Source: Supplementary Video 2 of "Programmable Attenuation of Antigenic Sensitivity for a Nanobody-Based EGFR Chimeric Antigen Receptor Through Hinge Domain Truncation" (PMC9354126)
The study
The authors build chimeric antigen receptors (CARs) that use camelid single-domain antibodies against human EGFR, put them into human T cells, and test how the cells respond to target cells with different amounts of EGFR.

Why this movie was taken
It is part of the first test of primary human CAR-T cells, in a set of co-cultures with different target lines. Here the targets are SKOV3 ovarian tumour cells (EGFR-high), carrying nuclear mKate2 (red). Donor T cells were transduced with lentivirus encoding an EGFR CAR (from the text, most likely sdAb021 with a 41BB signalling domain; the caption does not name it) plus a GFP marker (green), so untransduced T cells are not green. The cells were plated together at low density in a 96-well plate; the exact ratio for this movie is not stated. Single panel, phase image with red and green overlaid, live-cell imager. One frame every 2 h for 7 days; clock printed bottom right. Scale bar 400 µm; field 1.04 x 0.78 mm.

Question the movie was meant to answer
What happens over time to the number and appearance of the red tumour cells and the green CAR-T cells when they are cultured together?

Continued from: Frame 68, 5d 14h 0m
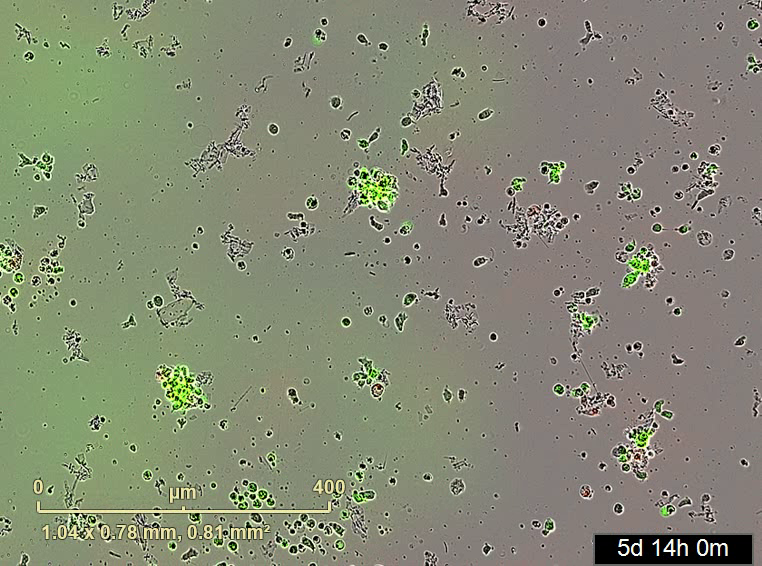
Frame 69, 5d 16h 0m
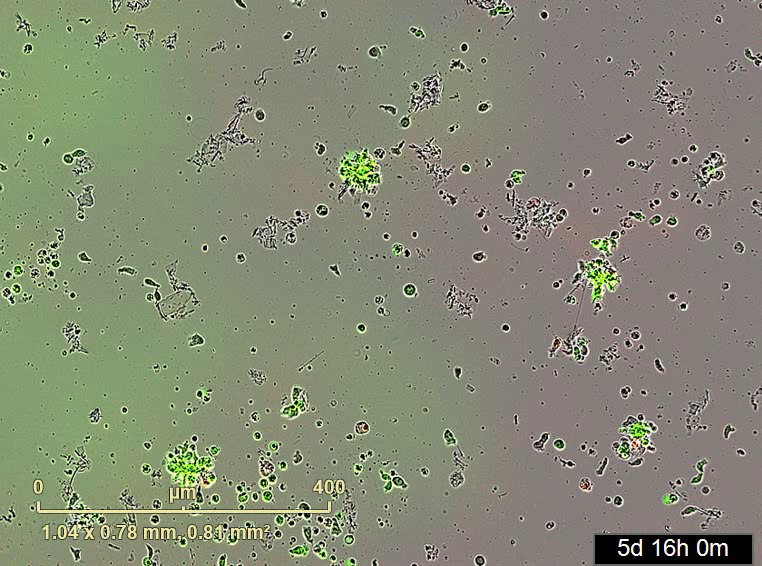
The CAR-T cells on the right have gathered into one larger aggregate and apparently towed a corpse along. The compact GFP-positive group there is gone from its place, and a branched aggregate now sits where it and the neighbouring, debris-bound group could have met. A straight thread still links this aggregate to mKate2-positive debris and attached T cells, which moved about 70-80 µm toward it. The thread kept a similar length, so it could be a membrane tether or an inert fibre, but traction by motile T cells probably moved the load.

The large lower aggregate travelled about 105 µm back toward the round cells near the lower edge, while a cell-free fibre drifted up and away. One shared flow again fits poorly, although local currents remain possible.

GFP-positive cells no longer touch the long-isolated corpse, which has shifted roughly 55 µm, so its attachment was reversible. The left-edge aggregate has apparently left the field. No spread SKOV3 cell has reappeared, and CAR-T numbers show no clear net change.

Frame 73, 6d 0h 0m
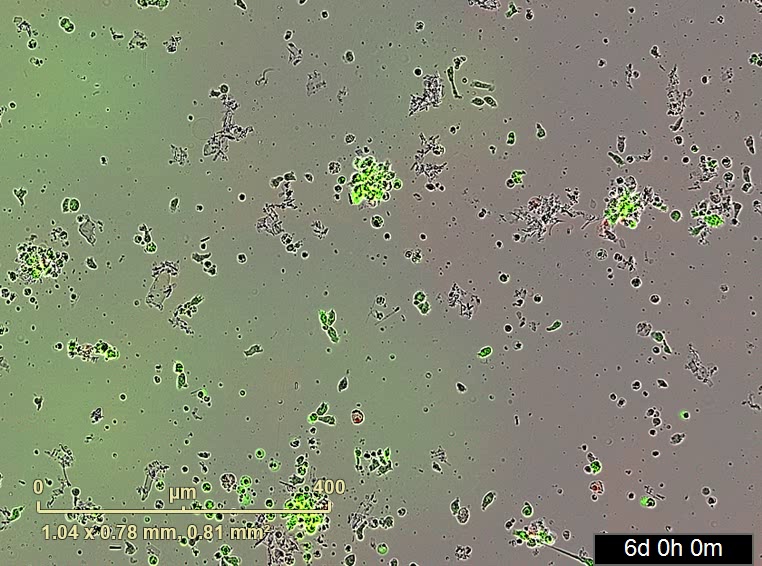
The CAR-T cells on the right have dropped their tethered corpse, returned to it and apparently hauled it away. Their aggregate left by 5d 18h, moving roughly 120 µm outward, while the thread stayed with the mKate2-positive debris. It came back beside the debris by 22h, and by 6d 0h the debris was gone from its place and a matching fragment sat at the aggregate's edge, about 150 µm away. Because the thread outlasted the departure, it was probably an inert fibre; my membrane-tether reading now looks less likely.

The lower-right aggregate moved toward the lower edge and lost bulk by 20h. A long process with a GFP-positive cell at its end persisted from 22h to 6d 0h, so some stretched links last at least 2 h. The large lower aggregate migrated or drifted about 160 µm, while the upper-central one stayed nearly in place. A GFP-positive group re-entered from the left edge, possibly the one I said had left.

No spread SKOV3 cell has reappeared, and CAR-T numbers show no clear net change.

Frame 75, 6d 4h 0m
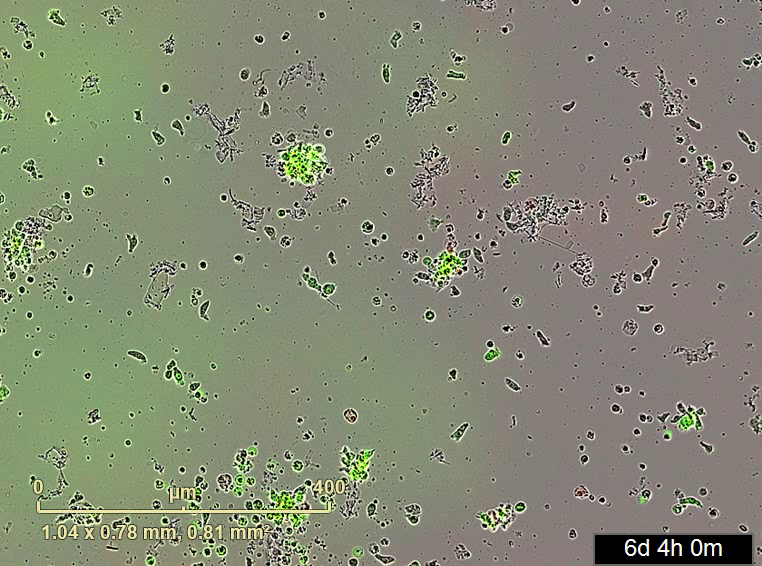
The CAR-T aggregate on the right keeps hold of its corpse fragment while it travels. It moved about 170 µm inward by 6d 2h, passing below the large debris patch, then another 110 µm or so by 4h, with mKate2-positive material at its edge throughout. That supports the haulage I inferred earlier. A straight thread now hangs from the debris patch and stayed as the aggregate moved on, as expected of an inert fibre. Loose debris nearby moved upward instead, so one shared flow cannot explain the aggregate's path, though local currents remain possible.

Three GFP-positive cells above the large lower aggregate became a cluster of about six by 2h. It was gone by 4h, when a loose neighbouring group had become compact and brighter, so the cells probably joined it. The lower-right aggregate's long process lasted through 2h, then disappeared as the group moved inward.

No spread, mKate2-positive SKOV3 cell has reappeared, and CAR-T numbers show no clear net change.

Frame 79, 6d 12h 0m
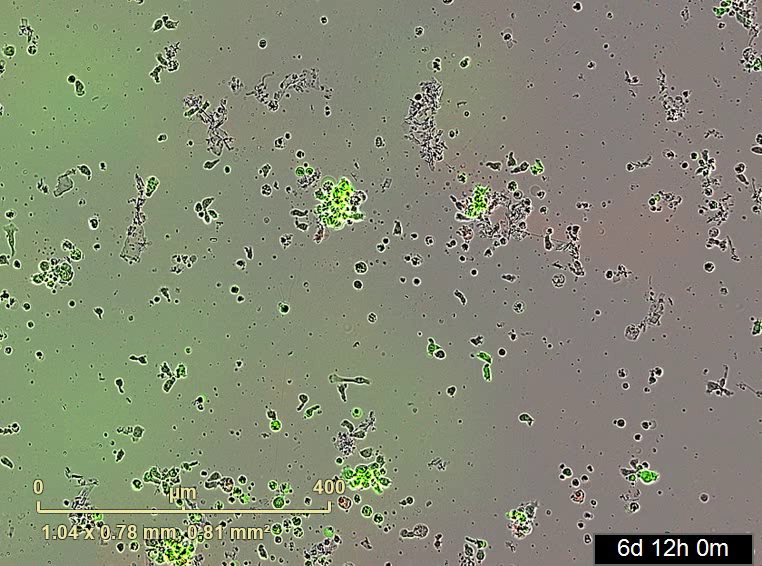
The CAR-T aggregates' hold on corpses proves temporary: by 6d 6h the right-hand group had moved about 110 µm upward without the fragment it had been carrying. A matching mKate2 fragment lay on the opposite side and stayed put until the upper-central aggregate came down beside it by 12h, when it shifted about 50 µm.

The right-hand group then docked on the large debris patch by 10h. The patch's pieces were drawn in around it, then partly returned by 12h, consistent with T-cell traction on a loose load. Similarly, a lower aggregate approached an isolated mKate2-positive corpse at 8h; the corpse left its place by 10h, and a similar one sat beside the aggregate about 130 µm lower at 12h, probably towed.

GFP-positive area is now about a quarter below its level at the start of day 5, while free, compact small cells with little or no GFP have risen from about fifty to seventy. Dimming of GFP, loss of CAR-T cells or groups leaving the field could each contribute, and not all free cells need be alive. The left-edge group broke up or left the field. No spread, mKate2-positive SKOV3 cell has reappeared.

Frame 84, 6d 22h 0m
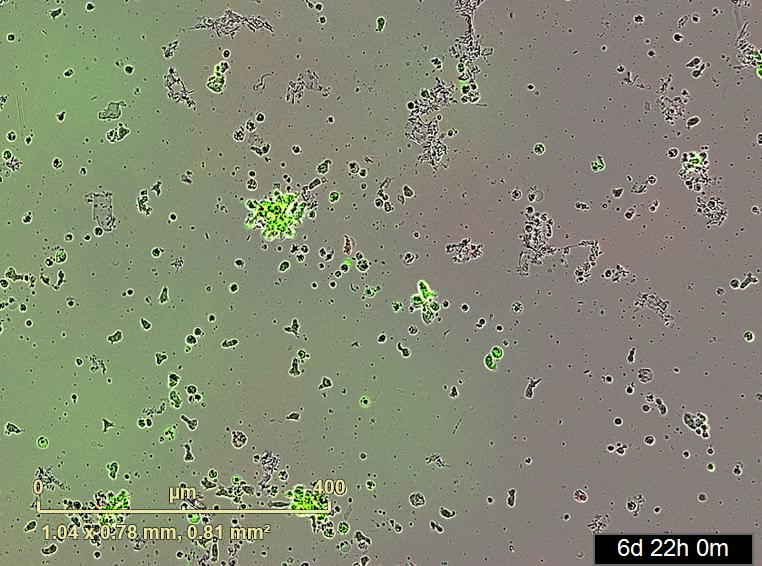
The CAR-T cells are still merging and letting go, and the two main aggregates have probably become one. The right-hand group slid off the debris patch by 6d 14h and sat below a neighbouring debris strip at 16h. It was gone by 18h, when the upper-central aggregate had moved toward it and grown. The merged aggregate then travelled roughly 140 µm the other way by 22h, leaving a weakly mKate2-positive fragment in place, so adhesion between T cells again outlasts adhesion to corpses.

A small GFP-positive group apparently crossed from the lower right toward the centre after 16h, at about 120-180 µm per 2 h, though its track is uncertain and drift may help. By contrast, one GFP-positive pair stayed within about 25 µm throughout and ended as two rounded cells; it was already double, so this is not evidence of division.

GFP-positive area has sunk to about a third below its day-5 level, through fading GFP, cell loss or exit from the field; these frames cannot separate them. No spread, mKate2-positive SKOV3 cell has reappeared: clearance by 2d 10h has held for over four days here. In the study's companion well with untransduced T cells and fibroblasts, SKOV3 cells instead grew about tenfold in six days, so loss of the tumour is not the default outcome.

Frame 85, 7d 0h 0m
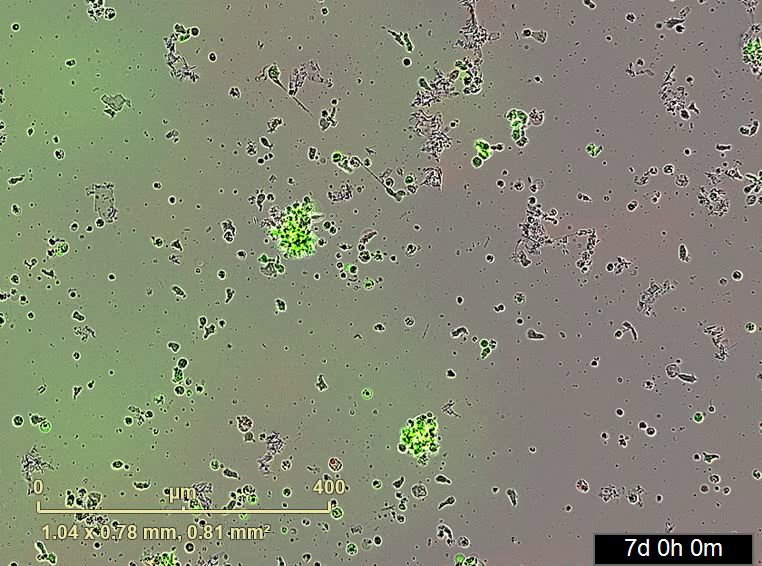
The CAR-T cells end the week still motile and clustered, with no visible living target to hold them. The large lower aggregate left its place, and a similar compact one now sits about 175 µm away toward the centre, probably the same group. A rounded, weakly mKate2-positive corpse lies near its old position, perhaps shed or uncovered. The merged upper aggregate moved only about 30 µm, so one shared flow again fits poorly, though local drift remains possible.

The small central GFP-positive group is no longer in place, while two compact groups have appeared in the upper field; they may be linked, but 2 h sampling cannot show it. The persistent pair is probably still there, as two smaller, rounder and dimmer GFP-positive cells within about 15 µm of its last position. Two new long, thin processes, one near GFP-positive cells, probably reflect stretched T cells or tethers.

No spread, mKate2-positive SKOV3 cell has reappeared by day 7. The T cells expanded early during killing, held a plateau to about day 5, and GFP-positive area now stands roughly a quarter lower, as contraction after antigen loss would predict, though fading GFP and traffic could do the same.

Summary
The CAR-T cells found EGFR-high SKOV3 cells, killed them and expanded during the killing. At 0h, about 18 rounded tumour cells shared the field with about four clearly GFP-positive cells. The tumour cells spread by 4-8h and some divided. A GFP-positive cell touched one target from 2h, and that target was a blebbed corpse by 10h; others followed, consistent with perforin- and granzyme-driven apoptosis, while unreached groups kept growing. Killing then overtook growth: about 15 intact tumour nuclei at 22h became six by 1d 14h and none by 2d 10h.

GFP-positive cells rose to roughly ten, twenty and fifty at those times, probably through CAR-driven proliferation plus arrival and brightening. The count reached perhaps sixty at 2d 20h and GFP-positive area stayed near a plateau to about day 5. It then fell by about a third by 6d 12-22h, while free small cells with little or no GFP rose from about fifty to seventy. Until day 7 the T cells stayed motile and formed aggregates that joined, split and moved, partly perhaps by drift. No spread SKOV3 cell reappeared.

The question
The movie answers the descriptive question clearly for this field. Red tumour cells go from rounded (0h) to spread and dividing, then to blebbed corpses; none is intact by 2d 10h, and at 3d 12h and 7d 0h only fading mKate2 fragments remain. Green cells go from a few small, round cells to many larger, elongated or clustered ones, with most of the rise between 22h and 2d 10h, and a late decline in GFP-positive area. Late counts are uncertain because of stacking, traffic and possible GFP dimming.

It answers the mechanism only partly. The contact-then-death sequences at 2-10h and 2d 4-10h support contact killing. The study's companion movies add controls: with untransduced T cells and fibroblasts, SKOV3 nuclei rose about tenfold in six days, whereas with sdAb021 CAR-T cells they were almost gone by four days, so CAR dependence is well supported. Raji and Ramos lymphoma cells, expected to lack EGFR, kept growing with these CAR-T cells. There, GFP-positive area still rose about five- to sevenfold by 2d 10h, against about fifteenfold here, so EGFR probably amplifies the expansion rather than accounting for all of it. Other differences between these target lines remain.

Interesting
First, CAR-T cells aggregate without a visible corpse core (4d 4h) and separate again (5d 8-10h), and GFP-positive groups also form beside Raji and Ramos cells. This suggests reversible T cell–T cell adhesion, possibly LFA-1/ICAM-1, which holds activated T cells together in mouse tumours (PMC6143661). I am confident of the clustering, but not of the molecules or how much drift contributes. Blocking LFA-1, with faster imaging and flow-tracking beads, would test both.

Second, some tumour cells died with only small, GFP-negative or dim cells touching them (1d 0-12h); faint GFP appeared among one pair's corpses by 1d 2h. Dim CAR-T cells or brief contacts missed between frames are the likeliest explanation, with soluble factors possible; confidence is moderate. Staining for CAR, imaging every few minutes and mixing in EGFR-knockout SKOV3 cells would separate these.

Third, T cells apparently haul corpses (2d 12h, 6d 0-4h) and later release them. Residual EGFR might retain T cells on dead targets, or adhesion may be nonspecific. Contact is clear, traction probable and EGFR involvement a guess. Offering EGFR-positive and EGFR-knockout corpses to CAR-T cells, with calcium imaging, would show whether corpses still signal.

